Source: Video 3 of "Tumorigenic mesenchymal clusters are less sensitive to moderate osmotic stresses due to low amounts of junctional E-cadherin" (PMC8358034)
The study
The authors culture small clusters of non-tumorigenic and tumorigenic epithelial or mesenchymal cells, add PEG 300 to the medium to apply moderate hyperosmotic stress, and measure migration, volume, stiffness and cell–cell junctions.

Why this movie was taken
It is the isotonic control, without PEG, for MCF-10A, a non-tumorigenic human breast epithelial line, growing as clusters on glass (fibronectin-coated, according to the text). Nuclei are stained live with SiR-DNA and shown in white on black; cell bodies and borders are not labelled. The coloured squares and dots are not fluorescence: they are most likely the tracking software's overlay, marking followed nuclei and their recorded trajectories. Single panel, Leica SP5 microscope, 20x lens. The movie covers 8 h in 96 frames, so about 5 min per frame (calculated, not stated). No clock or scale bar is printed. The cell line and condition are identified from file order and the supplementary legend, not from a label in the frames.

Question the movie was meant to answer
How far and how fast do cells in MCF-10A clusters move over 8 h in ordinary medium?

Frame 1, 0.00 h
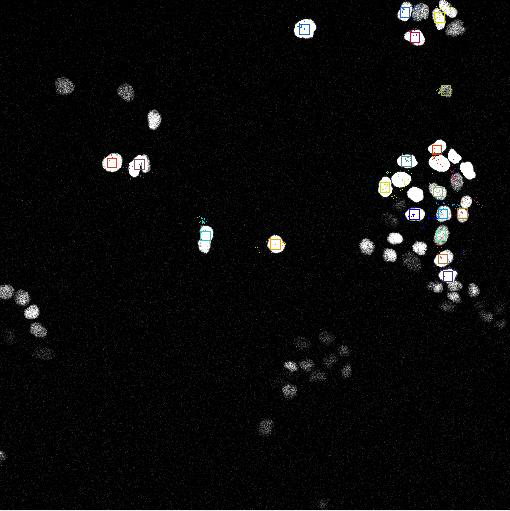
MCF-10A cells are non-tumorigenic breast epithelial cells that adhere to each other through E-cadherin junctions and to fibronectin through integrins. Each cell crawls by pushing out actin-driven protrusions and pulling with myosin, while its junctions pass those forces to its neighbours, so a cluster can stream together, shuffle internally or shed cells. Ordinary medium leaves cell volume and water balance unchallenged, so this movie probes the baseline motility against which PEG-induced water loss will be compared. SiR-DNA binds DNA, making each nucleus a stand-in for its cell's position; protrusions, junctions and cell volume stay invisible.

At the start, the population is sparse and unevenly grouped. One large colony holds about thirty nuclei, separated by gaps that are probably filled by spread cytoplasm, while smaller groups, pairs and apparently isolated cells have open substrate around them. Most nuclei are smooth and oval, as expected of interphase cells, and I see no clear metaphase plate or fragmented nucleus, although saturation hides chromatin detail in the brightest ones. The large differences in brightness probably reflect dye uptake, focus or DNA content, and cannot be read as cell health. Motion cannot yet be judged: the dots around tracked nuclei probably belong to the overlay's recorded paths.

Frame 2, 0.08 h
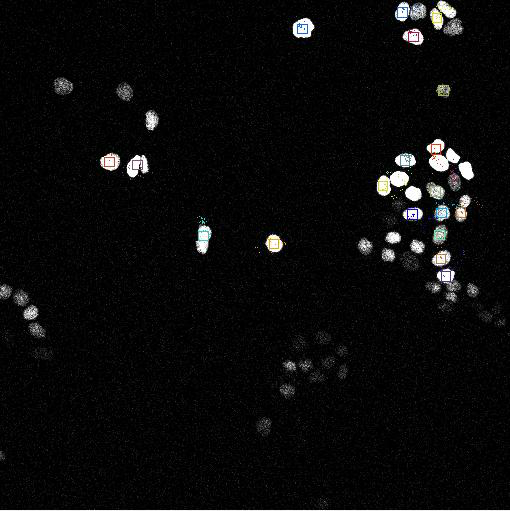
The MCF-10A cells show no clear migration of their own in these first five minutes. Nearly every nucleus shifts the same way by about a tenth of its diameter, in the large colony, in the separate lower cluster and in isolated cells far across the glass. Cells with no contact have no obvious way to coordinate such a step, so this is most likely stage drift, which would inflate measured speeds unless subtracted.

Within the colony, the nuclei keep their neighbours and spacing, so the cells have neither scattered nor rearranged detectably. That fits junctions and substrate adhesions holding them in place, but five minutes is short: lamellipodia can extend and retract in this time while the nucleus, coupled to the cytoskeleton, barely advances. Several faint nuclei dim slightly, more likely from focus than from a change in DNA. No nucleus clearly enters mitosis or fragments.

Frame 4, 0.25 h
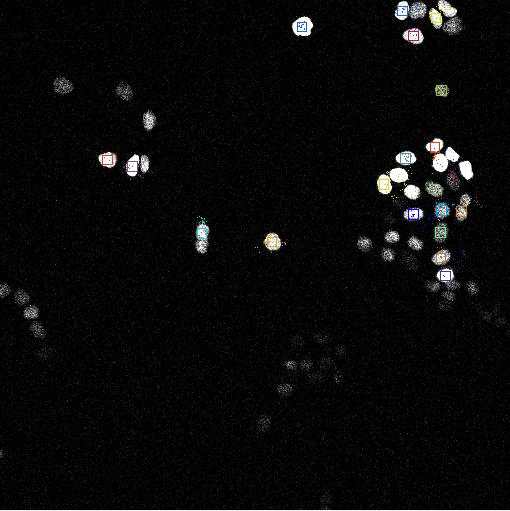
The MCF-10A cells only just begin to show motion of their own. A small shared shift persists, and against it one faint nucleus in the scattered group across the glass moves further than its neighbours, by about a tenth of its diameter, which stage drift cannot explain. In the close pair of that group a dark gap appears, but it is mostly optical: the nuclear centres barely move apart, while one nucleus fades out of saturation and so looks narrower. The pair next to the lone central cell does spread slightly, its centres parting by about an eighth of a diameter, probably as each cell protrudes toward free substrate, although junctions may still join their cytoplasm; nuclear repositioning inside stationary cells is an alternative.

Inside the large colony, a few nuclei edge a short way in different directions, yet all keep their neighbours. This fits slow shuffling of adherent cells rather than scattering or a coordinated stream. Many fainter nuclei dim further, in the lower cluster especially, which suggests focus drift or bleaching rather than DNA loss. I see no mitosis.

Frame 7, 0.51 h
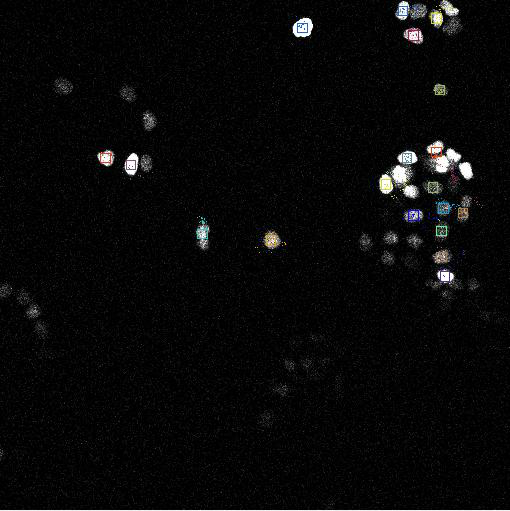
The cells are still making short, individual moves rather than migrating as a group. In the scattered group far from the large colony, one faint nucleus has advanced slightly toward its nearest neighbour. Below it, the nuclei of the close pair now move apart, by about an eighth of a diameter since 0.25 h and a little more in every frame, which favours slow crawling or stretching of the cells over jitter. The pair beside the lone central cell has closed up again, so its earlier spreading was not lasting separation; its nuclei may simply shift within adherent cells.

In the colony, nuclei edge in different directions but keep their neighbours, as expected if cohesive junctions permit local shuffling. Hazy signal now surrounds two of its brightest nuclei while nearby ones stay crisp, possibly from overlapping cells at another focal level or from cells rounding for mitosis; one frame cannot settle this. Fading hides several lower-cluster nuclei, so their disappearance is not evidence of cell loss. I see no clear division.

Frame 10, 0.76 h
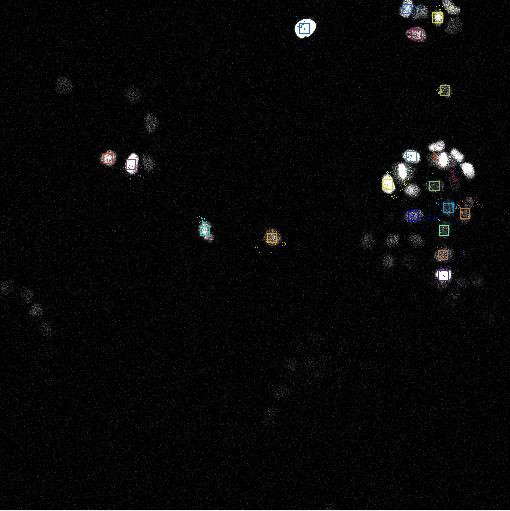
Two MCF-10A cells in the large colony are probably in mitosis. Both of the hazy bright nuclei tighten by 0.76 h into a narrow, intense body set in fainter signal, while their interphase neighbours stay broad ovals. That fits chromosomes condensing and gathering into a metaphase plate in a rounded cell; overlapping cells at another focal level are an alternative, and neither has separated yet.

Elsewhere the cells remain cohesive and rearrange locally. Beside the lone central cell, the two paired nuclei draw together until they overlap and their common axis tilts as the lower one slips sideways. This turning builds over fifteen minutes, so shared drift cannot explain it; probably each cell pulls on its partner through a junction while gripping the glass, though nuclear repositioning is also possible. In the colony, nuclei still shift unequally while keeping their neighbours, so junctions probably yield without breaking. Across the glass, the close pair keeps moving apart. Dimming continues across unconnected groups, so focus or bleaching explains it better than a cellular response.

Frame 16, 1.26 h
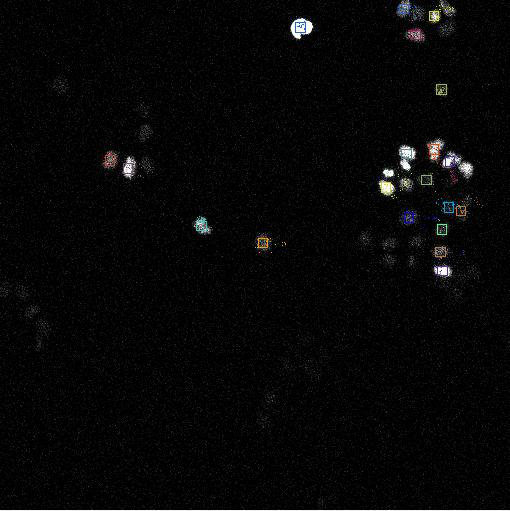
Two MCF-10A cells in the large colony divide. One nucleus, an oblique bright plate at 0.84 h, is gone at 0.93 h, and two compact bodies lie on either side of its position, about two-thirds of a nuclear diameter apart; neighbours overlap them, but the sudden split across the plate fits anaphase. Near the colony's outer edge, a second compact nucleus stays a single body until 1.01 h and is two smaller bodies by 1.09 h, already about one diameter apart. In anaphase, cohesin is cleaved and the spindle separates the chromatids within minutes. Cytokinesis cannot be seen, and this daughter separation should not be counted as migration.

Outside the colony, cells now travel further. In the small group across the glass, one faint nucleus advances about one diameter against the shared drift toward its neighbours, and its nearest neighbour also moves inward, probably by crawling or junctional pulling. The lone central cell moves toward the nearby pair, faster near the end, while its neighbours in the colony stay cohesive.

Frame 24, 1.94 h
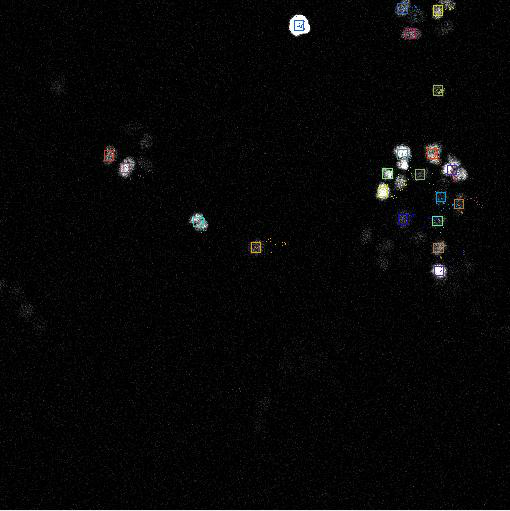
The daughters of the outer-edge division are leaving mitosis. They stay about one nuclear diameter apart, next to the cells that flanked them. The compact, intense chromatin of each becomes larger and dimmer by 1.94 h, as expected when chromosomes decondense and nuclear envelopes re-form. Probably both cells are also respreading, though neither envelope nor cytoplasm is labelled. The other division's daughters are harder to follow, because their neighbours overlap them.

Around them the colony rearranges from within: several inner nuclei shift by up to about half a diameter toward the daughters' side, while nuclei on another flank move inward by about a third of a diameter. Differing directions exclude stage drift; uneven myosin pulling through junctions could draw the cells together. No cell leaves.

Across the glass, the outermost faint nucleus advances steadily by about one diameter and its neighbour by half, so this small group keeps tightening. The lone central cell closes slightly on the nearby pair until about 1.6 h and then turns sideways, so its approach was not sustained.

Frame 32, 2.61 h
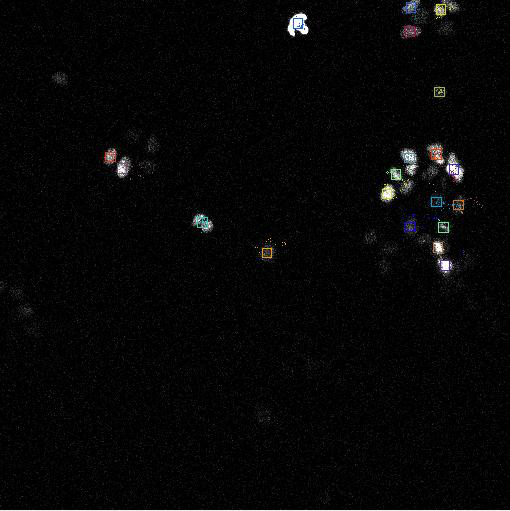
The large colony is drawing its edge inward while staying cohesive. Nuclei on the side facing the open glass move inward by about a third of a diameter and one deeper nucleus moves toward them. Unconnected cells share little of this, so drift cannot explain it; myosin tension carried through junctions is probable. The two daughters at that edge travel inward together, keeping their spacing. Both dim further, consistent with continued chromatin decondensation.

At the colony's lower edge, two nuclei draw closer, and the inner one becomes smaller and brighter between 2.36 and 2.61 h. Its chromatin may be condensing for mitosis, but a focus change is possible.

The lone central cell reverses, retreating from the nearby pair by about half a diameter, as a weakly persistent crawler would. That pair's nuclei barely change their spacing.

The very bright isolated nucleus progressively opens from a disc into a horseshoe. A prometaphase ring, a lobed nucleus or dying chromatin could look like this; saturation hides the distinction.

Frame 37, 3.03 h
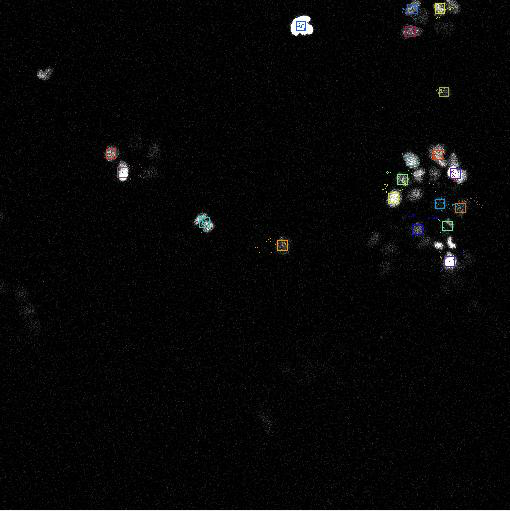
Another MCF-10A cell clearly divides at the large colony's lower edge, so the shrinking, brightening nucleus noted earlier was condensing for mitosis rather than drifting in focus. It is one body at 2.69 h and two compact bars by 2.78 h, a jump that fits anaphase. The bars then stay nearly one diameter apart and compact, so decondensation has not visibly begun. Just above them, its neighbour probably divides at the same time: its thin, bright bar shifts aside by 2.78 h and a faint second body appears on the other side. One chromatid set out of focus would explain the unequal brightness, although a metaphase plate beside another dim nucleus is possible.

The neighbours stay close, and the nuclei facing open glass continue inward beyond the shared drift, probably under junction-borne tension. The lone central cell keeps crawling toward the colony by about one diameter, so its reversal has become persistent.

A distant isolated nucleus jumps nearly one diameter outward within five minutes, then stays put, smaller, brighter and notched; sudden retraction or rounding is possible. The very bright nucleus changes outline without dividing, which weakens the prometaphase reading.

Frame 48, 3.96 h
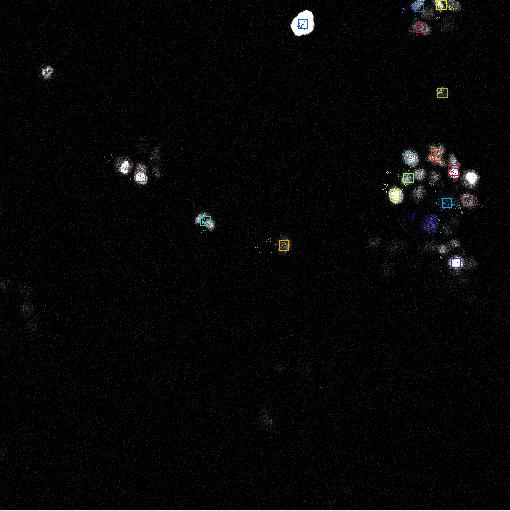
The daughters of the lower-edge division are now leaving mitosis. Their compact chromatin bars fade and broaden while the spacing stays near one diameter, as expected when chromosomes decondense and nuclear envelopes re-form. The bar just above them and the faint body beside it also fade and spread by about 3.3 h, as two daughters would, which supports a division there. At the colony's outer edge, another nucleus separates from an overlapping neighbour, brightens after 3.54 h, becomes a narrow bar within haze by 3.79 h and a compact disc by 3.96 h. It is probably condensed for mitosis, with a metaphase plate turning, but no chromatids separate, so nuclear rotation or a focus change remains possible.

Deeper colony nuclei shift toward that edge by up to about one diameter, while those on the opposite side barely outpace drift. The earlier inward draw has therefore become an uneven internal rearrangement, still without shedding cells.

Across the glass, the bright pair advances about one diameter toward its faint neighbours; the upper nucleus closes on its partner by 3.20 h, then the pair moves on more gradually. Crawling with junctional pulling is probable. The lone central cell stalls. The very bright nucleus smooths into an oval, which argues further against mitosis and against progressive fragmentation.

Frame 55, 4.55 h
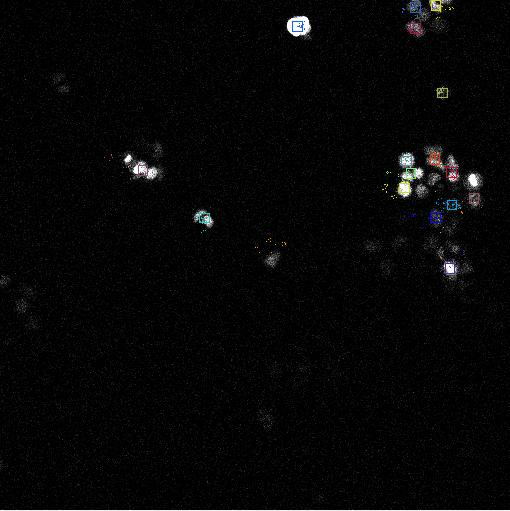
Two more MCF-10A cells divide, both outside the large colony. The distant isolated nucleus is one body at 4.04 h, elongates by 4.13 h and is two compact bodies by 4.21 h. Its sudden jump, shrinkage and notching, which I read as possible retraction, now look like mitotic rounding. The daughters dim quickly by 4.55 h, probably as chromatin decondenses, with focus contributing. Across the glass, the upper nucleus of the bright pair becomes two smaller bodies between 4.46 and 4.55 h, an abrupt split that fits anaphase. Isotonic medium therefore supports division with few or no neighbours.

In the colony, the bright nucleus facing open glass moves inward by over half a diameter, mostly after 4.21 h, so the edge keeps tightening. The suspected metaphase nucleus becomes a bar again without separating; it is either delayed or not mitotic.

The lone central cell turns away from the colony by about one diameter. Its tracking marker is lost, so the recorded path misses this reversal.

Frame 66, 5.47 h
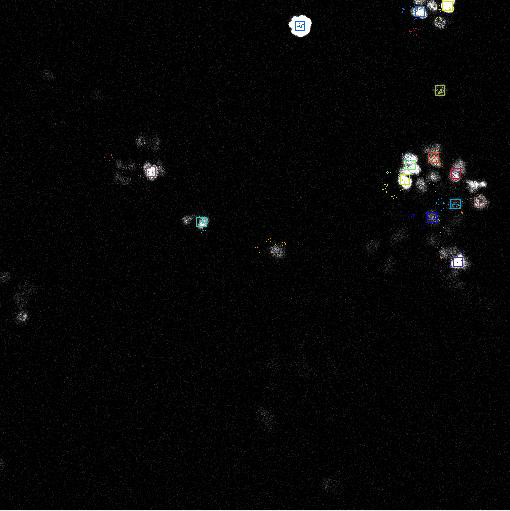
The isolated cell's daughters have left mitosis and are crawling apart on open glass. Their faint nuclei, about one diameter apart at 4.55 h, separate progressively to more than three, mostly after 5.05 h. That is too far and too slow for spindle separation, so the cells have probably respread and polarised in opposite directions. Daughters across the glass instead stay beside their neighbours while their chromatin dims and broadens, consistent with decondensation and with junctions restraining dispersal.

In the large colony, four nuclei facing open glass, including the two daughters of the earlier outer-edge division, draw together until they nearly overlap, continuing the tightening. The suspected metaphase nucleus, plate-like for about an hour and a half, stretches obliquely by 5.05 h and then becomes two unequal lobes that stay joined. Faulty anaphase with a chromatin bridge is plausible; in other human cell lines SiR-DNA under imaging light causes such bridges (PMC10509460). Fragmentation or overlapping cells could look the same.

The lone central cell reverses again; its nucleus becomes compact and bright, then fades by 5.47 h without dividing, so rounding or focus is likelier than mitosis. The very bright nucleus lobes and becomes round again, so its shape changes have so far been reversible.

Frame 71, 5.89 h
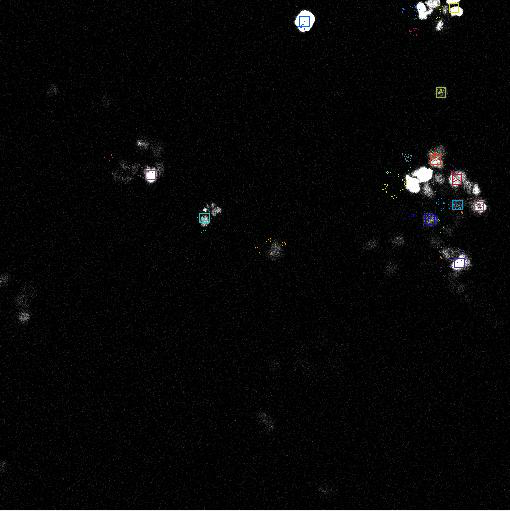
One MCF-10A cell is probably dying in the pair near the lone central cell. Its faint nucleus becomes compact and bright by 5.64 h, breaks into small, uneven bodies by 5.73 h, and these swing around the partner to its other side and dim by 5.89 h. Condensation to break-up in about fifteen minutes suits apoptosis, in which caspase-activated nucleases cut the DNA and cell blebbing can throw fragments about. A disordered mitosis is less likely; without a caspase marker it cannot be excluded.

At the colony's open edge, the crowded nuclei turn intensely bright after 5.64 h and form two touching masses that move inward by about half a diameter, extending the tightening. A group at the field's edge also brightens, but the lower cluster and other distant cells do not, so a general change of focus is unlikely; stacking or rounding of crowded cells would concentrate the signal. Tracking is lost here, so recorded paths miss this movement. The suspected delayed-mitosis lobes separate slightly, still undecided.

The isolated cell's daughters stop separating and move the same way, with spacing between three and four diameters.

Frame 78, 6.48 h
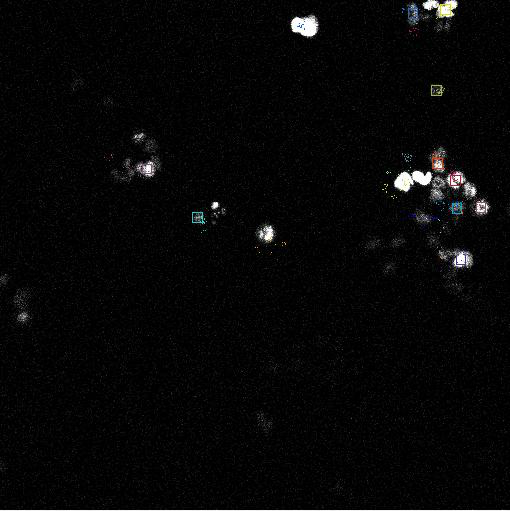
The pair near the lone central cell keeps behaving as if one cell has died. Its chromatin stays in uneven pieces that shrink to compact specks, rather than forming two daughter nuclei, which strengthens the apoptosis reading.

The very bright isolated nucleus swells by 6.15 h and is pinched into two unequal, touching lobes by 6.48 h. Break-up of a dying nucleus or division of a cell with much DNA could both begin this way. In the group at the field's edge, a nucleus that had been a narrow bar since 5.64 h is replaced at 6.15 h by two bodies side by side, which then fade, so that cell probably divides.

The lone central cell's nucleus brightens between 6.23 and 6.40 h, contracts and shifts about one diameter. Rounding, perhaps before mitosis, is plausible, but this cell brightened before without dividing, so a focus change remains possible.

At the colony's open edge the tightening partly reverses: the outer bright nucleus moves back toward free glass, while its partner stretches into a crescent and the two separate. Probably protrusion now outpulls junctional tension. The suspected delayed-mitosis lobes come back into contact side by side, still unequal in brightness, as incompletely separated daughters might; a lobed nucleus remains possible.

The isolated cell's daughters approach steadily, from over three diameters to about two and a half, mainly because the outer one crawls back.

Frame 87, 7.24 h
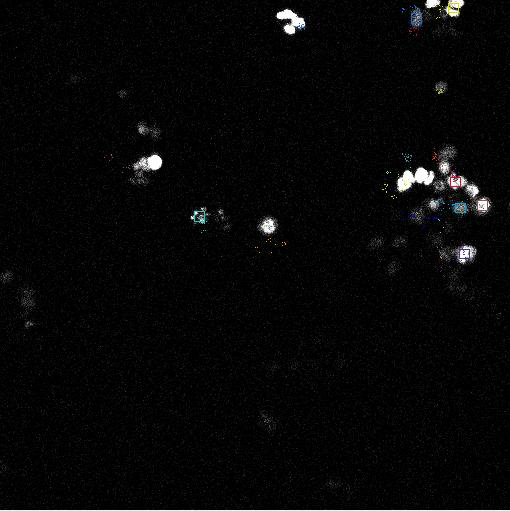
At least one more MCF-10A cell is probably dying. The very bright isolated nucleus, already two-lobed, draws out into a chain of bodies at 6.57 h and is two separate bodies by 6.65 h. The larger round mass swings around the smaller one within minutes, then shrinks and dims between 6.99 and 7.16 h, leaving an arc of uneven lobes by 7.24 h. This looks like apoptotic fragmentation with loosely held pieces, although division of a polyploid cell is not excluded.

Near the lone central cell, the dead cell's fragments keep rearranging and fade by 7.24 h. Bright specks now surround the surviving nucleus; it may be engulfing debris, as epithelial neighbours can, or breaking up itself.

Across the glass, one nucleus becomes a smooth, intensely bright disc after 6.74 h. Its chromatin is probably condensing, for mitosis or death.

The lone central cell stays round and bright for 45 minutes without dividing, weakening the premitotic reading. The isolated cell's daughters separate again, to just over three diameters. The large colony stays cohesive, its open edge barely moving.

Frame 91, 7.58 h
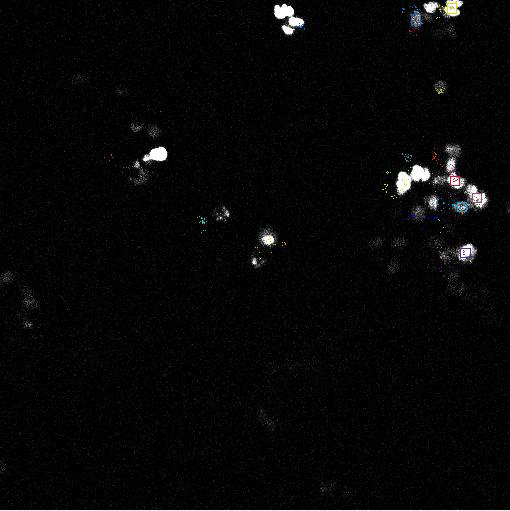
The death in the pair near the lone central cell now probably involves both partners. The nucleus I called the survivor is a cluster of separate specks by 7.41 h and dims by 7.58 h, so apoptosis fits better than debris engulfed by a living cell. The other fragment group travels about three diameters in 20 minutes, passing below the lone cell. Dead cells detach easily, so floating or being dragged by neighbours is likelier than crawling; such motion should not count as migration.

The lone cell's nucleus moves the same way by under a diameter, and its signal contracts to a bright off-centre core within haze. Pyknosis is possible, as are rounding and focus. The very bright isolated nucleus continues separating into distinct lobed bodies, supporting fragmentation.

Across the glass, the neighbour of the smooth bright disc brightens and rounds, then merges with it by 7.49 h; the mass becomes drop-shaped. Overlapping rounded cells or blebbing could explain this, but it is not anaphase. The large colony stays cohesive, with small local shifts.

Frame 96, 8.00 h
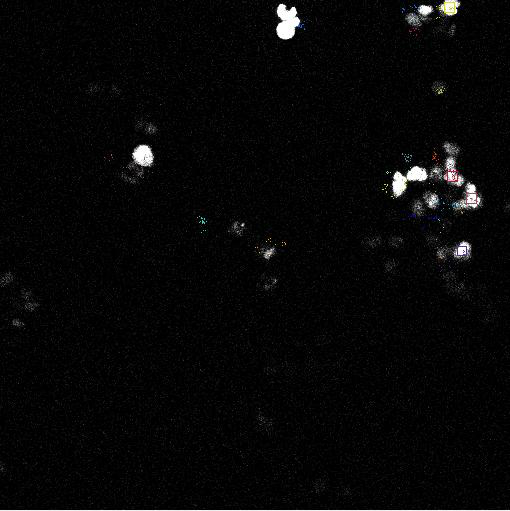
The lone central cell now appears to be dying. Its bright core slips to one side of its haze, the signal separates into two unequal bodies by 7.75 h, and these gather into a dim, irregular cluster rather than daughter nuclei. Apoptosis fits better than mitosis or rounding. This cluster and both neighbouring fragment groups move the same way, against the slight shared drift, suggesting loosely held remains carried by fluid or cells.

Across the glass, the drop-shaped mass retracts its tail, shows a dark gap at 7.83 h and becomes one smooth disc by 8.00 h. A rounded, blebbing cell is plausible; nothing separates as in anaphase. In the very bright isolated cell, one lobe swells by 7.75 h into a large smooth sphere. A degenerating nucleus may round up like this, but a similar sphere faded from view about forty minutes earlier, so a loose body returning to focus is also possible.

The isolated cell's daughters close steadily from about three diameters to one and a half, again mainly through the outer one. The large colony remains cohesive. Baseline motility over 8 h is therefore mostly short, reversing moves, and speeds need dividing and dying cells excluded.

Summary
MCF-10A cells grip the substrate through integrins and each other through E-cadherin. Their movement should therefore balance individual crawling against junctional pulling, although only nuclei are visible here. The large colony stayed cohesive for 8 h: nuclei shuffled in differing directions, cells facing open glass drew inward from about 2 to 6 h, and this partly reversed by 6.5 h. No cell visibly left it.

Five divisions are well supported: three in the colony (0.93 h, partly hidden by neighbours, 1.09 and 2.78 h), one in an isolated cell (4.21 h) and one across the glass (4.55 h). Two more are probable, in a colony neighbour at 2.78 h and in the group at the field's edge at 6.15 h. A further colony nucleus stayed plate-like for about an hour and a half and then became two joined lobes from 5.05 h, perhaps a faulty anaphase. Colony daughters that could be followed stayed close, whereas the isolated cell's daughters separated to more than three diameters by 5.47 h and later returned.

Outside the colony, a faint cell in a pair probably died by apoptosis at about 5.7 h. Its partner, the very bright isolated cell and the lone central cell then showed probable death between 6.5 and 8 h. Signal falls across the whole field in the first 1.3 h and then levels off, and it does the same in the PEG and EGTA movies of these cells. Settling focus or dye redistribution explains that better than cell state or steady bleaching, which would have continued.

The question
The movie answers this partly. Most colony cells I could follow shifted about half to two nuclear diameters, with weak persistence. The lone central cell repeatedly reversed and its signal ended less than one diameter from its start (0.00 and 8.00 h), despite a much longer path; other MCF-10A cells tracked at low density also alternate directional runs with re-orientation (PMC2835765). The fastest sustained crawling, about two nuclear diameters per hour, came from the lone cell between 2.4 and 3.1 h and from one isolated daughter between 4.8 and 5.5 h. I cannot give trustworthy micrometres per hour: there is no scale bar, the time step is calculated, and drift is visible by 0.08 h. Tracking markers fall from about nineteen at the start to four at the end, while mitosis and drifting fragments also move chromatin. This movie alone gives no comparison with PEG.

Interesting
First, the probable deaths occurred in isolated or paired cells late in the movie, with none clear in the colony, although its merged bright nuclei cannot be judged. Contact may support survival, or the dye and illumination may harm exposed cells. In other human cells SiR-DNA triggers DNA damage responses and G2 arrest (PMC5962532), and with imaging light it causes anaphase bridges (PMC10509460), which could also explain the joined lobes. The fragmentation is fairly convincing, its link to isolation weak because numbers are small. A caspase-3/7 reporter, dye-free and low-light controls, and varied cluster size would test this.

Second, the isolated cell's daughters separated, approached, separated and approached again (4.55–8.00 h). They may retain a cytoplasmic bridge or attract each other, or simply crawl randomly. I am confident of the motion but not its cause. Membrane and midbody labels, plus many sister pairs compared with unrelated pairs, would distinguish these.

Third, the colony's open edge tightened over hours and then partly relaxed, perhaps as myosin tension and protrusion shifted balance. Confidence is moderate, since nuclei overlap and brighten there. Myosin and E-cadherin reporters with traction-force imaging, and blebbistatin, would test it.

